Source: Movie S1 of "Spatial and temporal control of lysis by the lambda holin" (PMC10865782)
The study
The authors use time-lapse microscopy of single cells to ask what determines how, and where on the cell, E. coli changes when phage lambda ends its infection cycle. Lambda makes three kinds of lysis protein: a holin (acts on the inner membrane), an endolysin (cell wall) and spanins (outer membrane).

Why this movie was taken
It compares a phage with all lysis proteins to one lacking spanins. The text describes two clips: first, E. coli MG1655 carrying the λ900 prophage; second, MG1655 carrying λ900 with amber mutations in both spanin genes (Rz, Rz1). The prophage was induced by heat (42°C for 15 min, then 37°C) and cells were sampled at 45 min. Phase contrast, 20x objective, no fluorescent marker; intact cells look dark. The methods give 0.5-5 frames/s. The red number is a clock, probably in seconds (unit not printed); it probably restarts with the second clip. Each clip has its own 5 µm scale bar, and magnification differs between clips.

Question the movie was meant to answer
How do the shape and phase darkness of a cell change over time, where on the cell do changes appear, and do the two clips differ?

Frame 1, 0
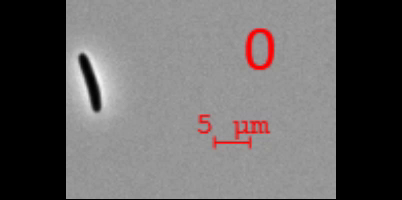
This is a single *E. coli* cell in which heat induction has inactivated the prophage's repressor and switched the phage to lytic growth. By now, at least 45 min after induction, it is probably packed with new virions that cannot leave until three barriers fail. From other work, holin builds up harmlessly in the inner membrane until, at a genetically set moment, it collects into large rafts and opens micron-scale holes. Endolysin, until then held in the cytoplasm, escapes through them and cuts the peptidoglycan that bears turgor. The spanins Rz and Rz1, linked across the periplasm, then disrupt the outer membrane, probably by fusing it with the inner one. This first clip should carry the full set; the second removes the spanins, testing whether a cell without its wall can still be held by its outer membrane.

At clock 0 the envelope still works as a whole. The cell is a smooth, slightly curved rod about 8 µm long, with both poles rounded and no bulge, so the wall is still setting its shape. It is evenly phase-dark from pole to pole, so it retains its dense cytoplasm. Holin may already be abundant, but phase contrast cannot show it, and nothing yet marks where the envelope will fail.

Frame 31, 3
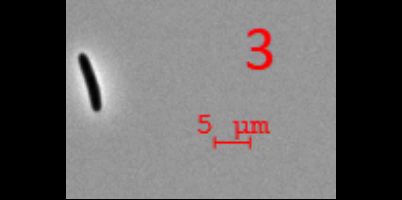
The cell has not visibly changed: it is still a smooth, evenly phase-dark rod with no bulge, bend or pale patch at either pole or along its sides. The wall is therefore still setting the cell's shape, and no large loss of cytoplasm has occurred.

This does not prove that holin has yet to trigger. Holin holes would collapse the membrane potential and release endolysin into the periplasm, but the cell could stay dark and rod-shaped until enough peptidoglycan had been cut. Loss of turgor at triggering might shorten the cell slightly, since the wall is stretched elastically. Any difference in length here is only about 0.1 µm, too small to separate from a focus or frame-to-frame shift. The cell is either still before triggering or in the brief, hidden stage after it.

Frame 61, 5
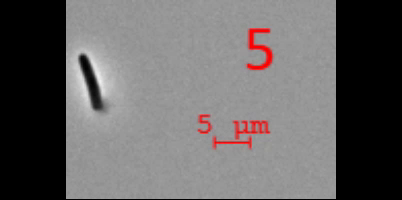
The envelope has now failed locally at one pole, and the cell has begun to lyse. That pole has lost its smooth, rounded cap and looks blunt. A faint grey smear about 1 µm across extends from its side, with no sharp outline, which suggests cytoplasm spilling out through a breach. A thin-walled bulge caught as it bursts would look similar and cannot be excluded.

For this to happen, holin must already have opened the inner membrane and endolysin must have cut enough peptidoglycan, so the clock 3 frame probably fell in or near the hidden stage after triggering. With all its lysis proteins, including spanins, the cell would have no outer membrane barrier left at the weakened site.

The rest of the rod keeps its shape, and the opposite pole is still rounded and dark. The cell has begun to pale in a gradient: the last 2 µm beside the breach has lightened most, the adjoining part slightly, and the far half hardly at all. Loss of dense contents therefore starts at the failed pole, and most of them have yet to leave. Why this pole failed first is not visible here.

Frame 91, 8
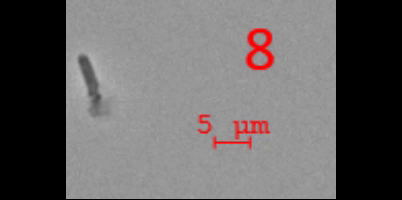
The cell has burst through the failed pole and lost a large share of its dense contents within about three clock units, so the phage progeny are probably escaping too, though single virions are too small to see here. The remaining rod has paled from nearly black to mid-grey along its length, keeping a little under half of its former contrast with the medium, and this includes the far, still-rounded pole. One breach could explain this, because the cytoplasm is a continuous compartment; no second opening is visible. The outflow was probably pushed by the osmotic pressure of trapped macromolecules.

The last 2 µm or so at the breached end has crumpled into a narrow, irregular remnant, ending in a faint, roughly rounded patch about 1.3 µm across that reaches beyond the old pole. This could be membrane left from a bulge that burst, or spilled contents still attached, so a short-lived bulge between frames remains possible.

The other 6 µm keeps its rod shape without turgor, so enough wall probably survives there to hold it. Endolysin's damage therefore looks uneven, or rupture came before digestion was complete. In other experiments, cells lysed by the complete lambda cassette were also mostly left as rod-shaped ghosts (PMC12819732).

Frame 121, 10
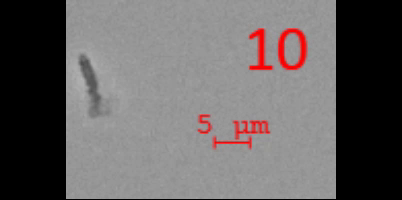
The burst cell is now turning from an emptying rod into a collapsing envelope remnant. The half of the shell nearest the breach has narrowed, by roughly a tenth to a fifth, and its sides look uneven, while the middle keeps its width. The far pole has also changed: its last 1 µm or so has paled markedly, with a darker band just behind it, so the remaining contents may be drawing back from that pole. A small second opening there would look similar and cannot be excluded.

The shell is therefore losing stiffness beyond the original breach. Endolysin is probably still cutting peptidoglycan along the cell, while outflow removes the contents that had filled it. A slight roll or focus shift could add to the narrowing.

The rest of the rod has paled little further, so the rapid outflow has slowed. It remains clearly darker than the medium, so the cell still holds material, perhaps DNA, ribosomes and folded membrane. The faint, rounded patch at the broken pole is still attached and has hardly moved, which fits collapsed membrane or tethered debris better than free cytoplasm, which should have diffused away.

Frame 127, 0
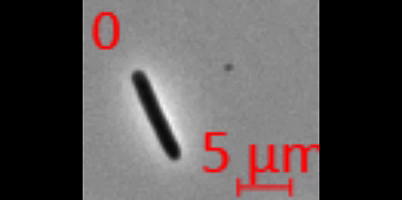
This is a different cell, at the start of the second clip: it should carry the prophage with amber mutations in both spanin genes. MG1655 lacks an amber suppressor, so it should make only truncated, non-functional Rz and Rz1, while holin and endolysin are unaffected. The inner membrane and wall can therefore still be attacked, but nothing encoded by the phage should disrupt the outer membrane.

At this point the missing spanins make no visible difference. The cell is a straight, smooth rod about 9 µm long with two rounded poles, so its wall is bearing turgor and setting its shape. It is uniformly phase-dark, so its dense cytoplasm is still inside. As in the first clip, holin may already have triggered without showing. If the outer membrane can hold a cell without its wall, as other work on spanin mutants suggests, this rod should round up and stay dark rather than burst at a pole.

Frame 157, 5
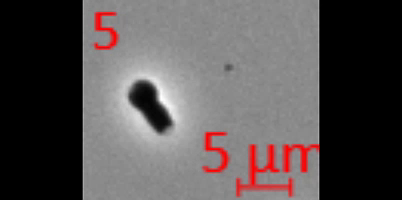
Without spanins, the cell is rounding up instead of bursting. One end has swollen into a smooth bulb about 2.7 µm across, and the cell has shortened from about 9 to 5.5 µm. Holin must therefore have triggered and endolysin must have cut enough wall that it no longer dictates a rod. The still-tubular half is also thicker than the original rod, so wall weakening probably extends beyond the bulb, though unevenly.

The cell stays nearly black, so its dense cytoplasm is still held, supporting the prediction that the outer membrane can act as the last barrier. Osmotic pressure probably drives the rounding: a shorter, fatter shape encloses more volume within roughly the same membrane area.

The opposite pole is now blunt, with a small pale patch at one corner. It could be a fluid-filled pocket where cytoplasm has pulled away from the outer membrane, or a minor leak; no large spill is visible.

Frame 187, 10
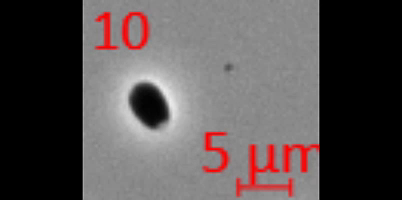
The spanin-less cell has nearly finished losing its rod shape: the bulb and the tubular half have merged into one smooth oval, about 4.6 µm long and 3.1 µm wide. Wall weakening has therefore spread along the whole cell, probably as endolysin kept cutting peptidoglycan, and the uneven resistance seen at clock 5 has largely gone. The remaining elongation may reflect leftover wall or incomplete rounding.

If the cell is round in cross-section, its volume has grown by about 40% since clock 5 while its surface area has grown only by about a tenth. This fits water entry into an envelope that mainly reshapes, with a little extra membrane perhaps drawn from folds. The cell stays nearly black, so the outer membrane probably still holds most macromolecules, although contrast this deep could hide some dilution. The first cell had burst and paled by this clock reading, though the two clocks need not start from the same point in lysis.

The pale notch persists at the same end without spreading, which favours a fluid-filled pocket over a major leak. No outer boundary is resolved around it here, but in another movie of this study a spanin-less cell showed a pale polar cap with a faint rounded rim as it rounded up.

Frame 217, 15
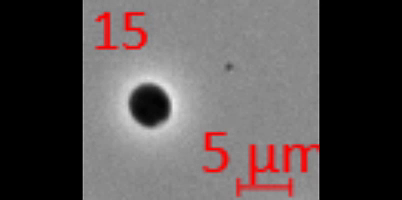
The spanin-less cell has become an almost spherical, wall-weakened cell without bursting. It is now about 4.1 by 3.8 µm, with its long axis nearly gone, so little shape-holding wall can remain. Most of the shortening came before clock 5; since clock 10 the cell has shortened by about 0.5 µm and widened by about 0.6 µm, as expected if rounding continues while water still enters.

If the cell is truly round, its volume has risen by a further 20-25% since clock 10 and its surface by about a tenth. That is more than a bilayer can usually stretch, so reshaping at constant area does not explain it alone. Membrane folds may be opening out, or the cell may be flattened; blurred edges make both figures rough.

The cell stays nearly black, with only slight internal unevenness that could reflect dilution, so the outer membrane probably still retains most macromolecules. The pale notch has shrunk to a shallow dent, consistent with the swelling cell body filling a fluid pocket and arguing against a growing leak.

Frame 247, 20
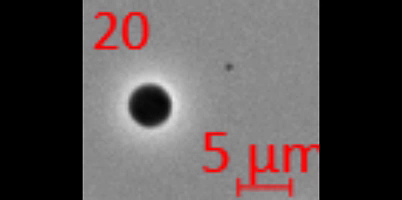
The spanin-less cell has finished rounding up and now looks like a sphere about 4.1 µm across, with no trace of a rod axis. Its diameter has hardly changed since clock 15, so swelling has slowed sharply. A sphere encloses the most volume for its membrane area, so further water entry would have to stretch the envelope. The outer membrane is probably now under tension and balancing the osmotic pressure of trapped macromolecules.

The last dent has disappeared into a smooth outline, which fits the cell body filling a fluid pocket, though the cell could also have rolled. The cell is still nearly black and no material spills from it, so the outer membrane probably still holds most of the cytoplasm, and most of the phage with it. The spanin-carrying cell had burst at a pole and largely paled by clock 8. The contrast supports wall loss being enough to destroy the rod shape, while prompt bursting needs spanins.

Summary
In lambda lysis, holin opens the inner membrane, endolysin reaches and cuts the wall, and spanins disrupt the outer membrane. These molecules are not visible here; their roles come from other work.

The spanin-carrying cell was a smooth, dark rod at clock 0 and 3. By clock 5, one pole was blunt, appeared to spill cytoplasm, and the 2 µm beside it had begun to pale. By clock 8, the cell had burst there and lost about half of its contrast along its whole length, while about 6 µm kept a rod shape. By clock 10, that shell had narrowed toward the breach and paled at its far pole, but still held material.

The spanin-less cell also began as a dark rod, about 9 µm long. By clock 5, it had shortened to about 5.5 µm with a bulb at one end. It was oval at 10, almost round at 15, and a sphere about 4 µm across at 20. It stayed nearly black, so its outer membrane probably held most macromolecules as the wall failed and water entered. No burst was seen before the movie ended.

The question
The movie answers partly. The two cells differ clearly. With spanins, failure appears at one pole and darkness starts to fall beside it (clock 5) while the rod shape lasts, then darkness falls along the whole cell (8) and the shell begins to collapse (10). Without spanins, swelling is first seen as a bulb at one end (5), then involves the whole cell (10), which becomes a sphere (20) with little loss of darkness.

This supports the outer membrane as a last barrier that spanins remove, and agrees with other work in which spanin-defective lysis ends in spherical cells bounded by outer membrane (PMC5295617). However, one cell per clip cannot show how often poles fail first. Each clip is only five snapshots, triggering is invisible and the clocks need not start at the same stage, so delays cannot be compared. The movie also does not show whether the sphere eventually bursts.

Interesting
1. From clock 0 to 20, the spanin-less cell's volume rose roughly 2.5- to 3-fold and its surface by about a quarter to a third, assuming round sections. Almost none of the area gain came before clock 5, so the cell first rounded at nearly constant area and gained surface later. Bilayers stretch only a few percent, so folds or inner membrane may supply area, or the cell may be flattened. Swelling is very likely; the area gain is only moderately so. Membrane dye with 3D imaging would test it. Quantitative phase imaging would separate dilution from loss, since greater thickness can keep a diluted cell dark.

2. A pale notch opposite the bulb (clock 5-10) shrank by 15 and vanished by 20. It could be a periplasmic pocket that the swelling cell body refilled. In another movie of this study, a spanin-less cell showed a pale polar cap, there at its swollen end, with a faint rounded rim; it too disappeared as the cell became round. Confidence is moderate, because a small leak or rolling could still explain this cell. Periplasmic and outer membrane markers would tell.

3. The burst cell kept a rod-shaped shell at clock 8 that narrowed near the breach by 10, so endolysin may keep cutting after rupture. Confidence is low, because outflow, rotation or focus could contribute. Fluorescent D-amino acid labelling of the wall, with slower endolysin mutants, would test it.

4. In another movie of this study, a spanin-carrying cell in thioflavin T shortened by about 12% and thickened before its pole burst, as the dye signal rose. The cell here had not shortened measurably at clock 3, so it may not yet have triggered, or may already have shortened before the clip began. Denser frames with the dye would decide.

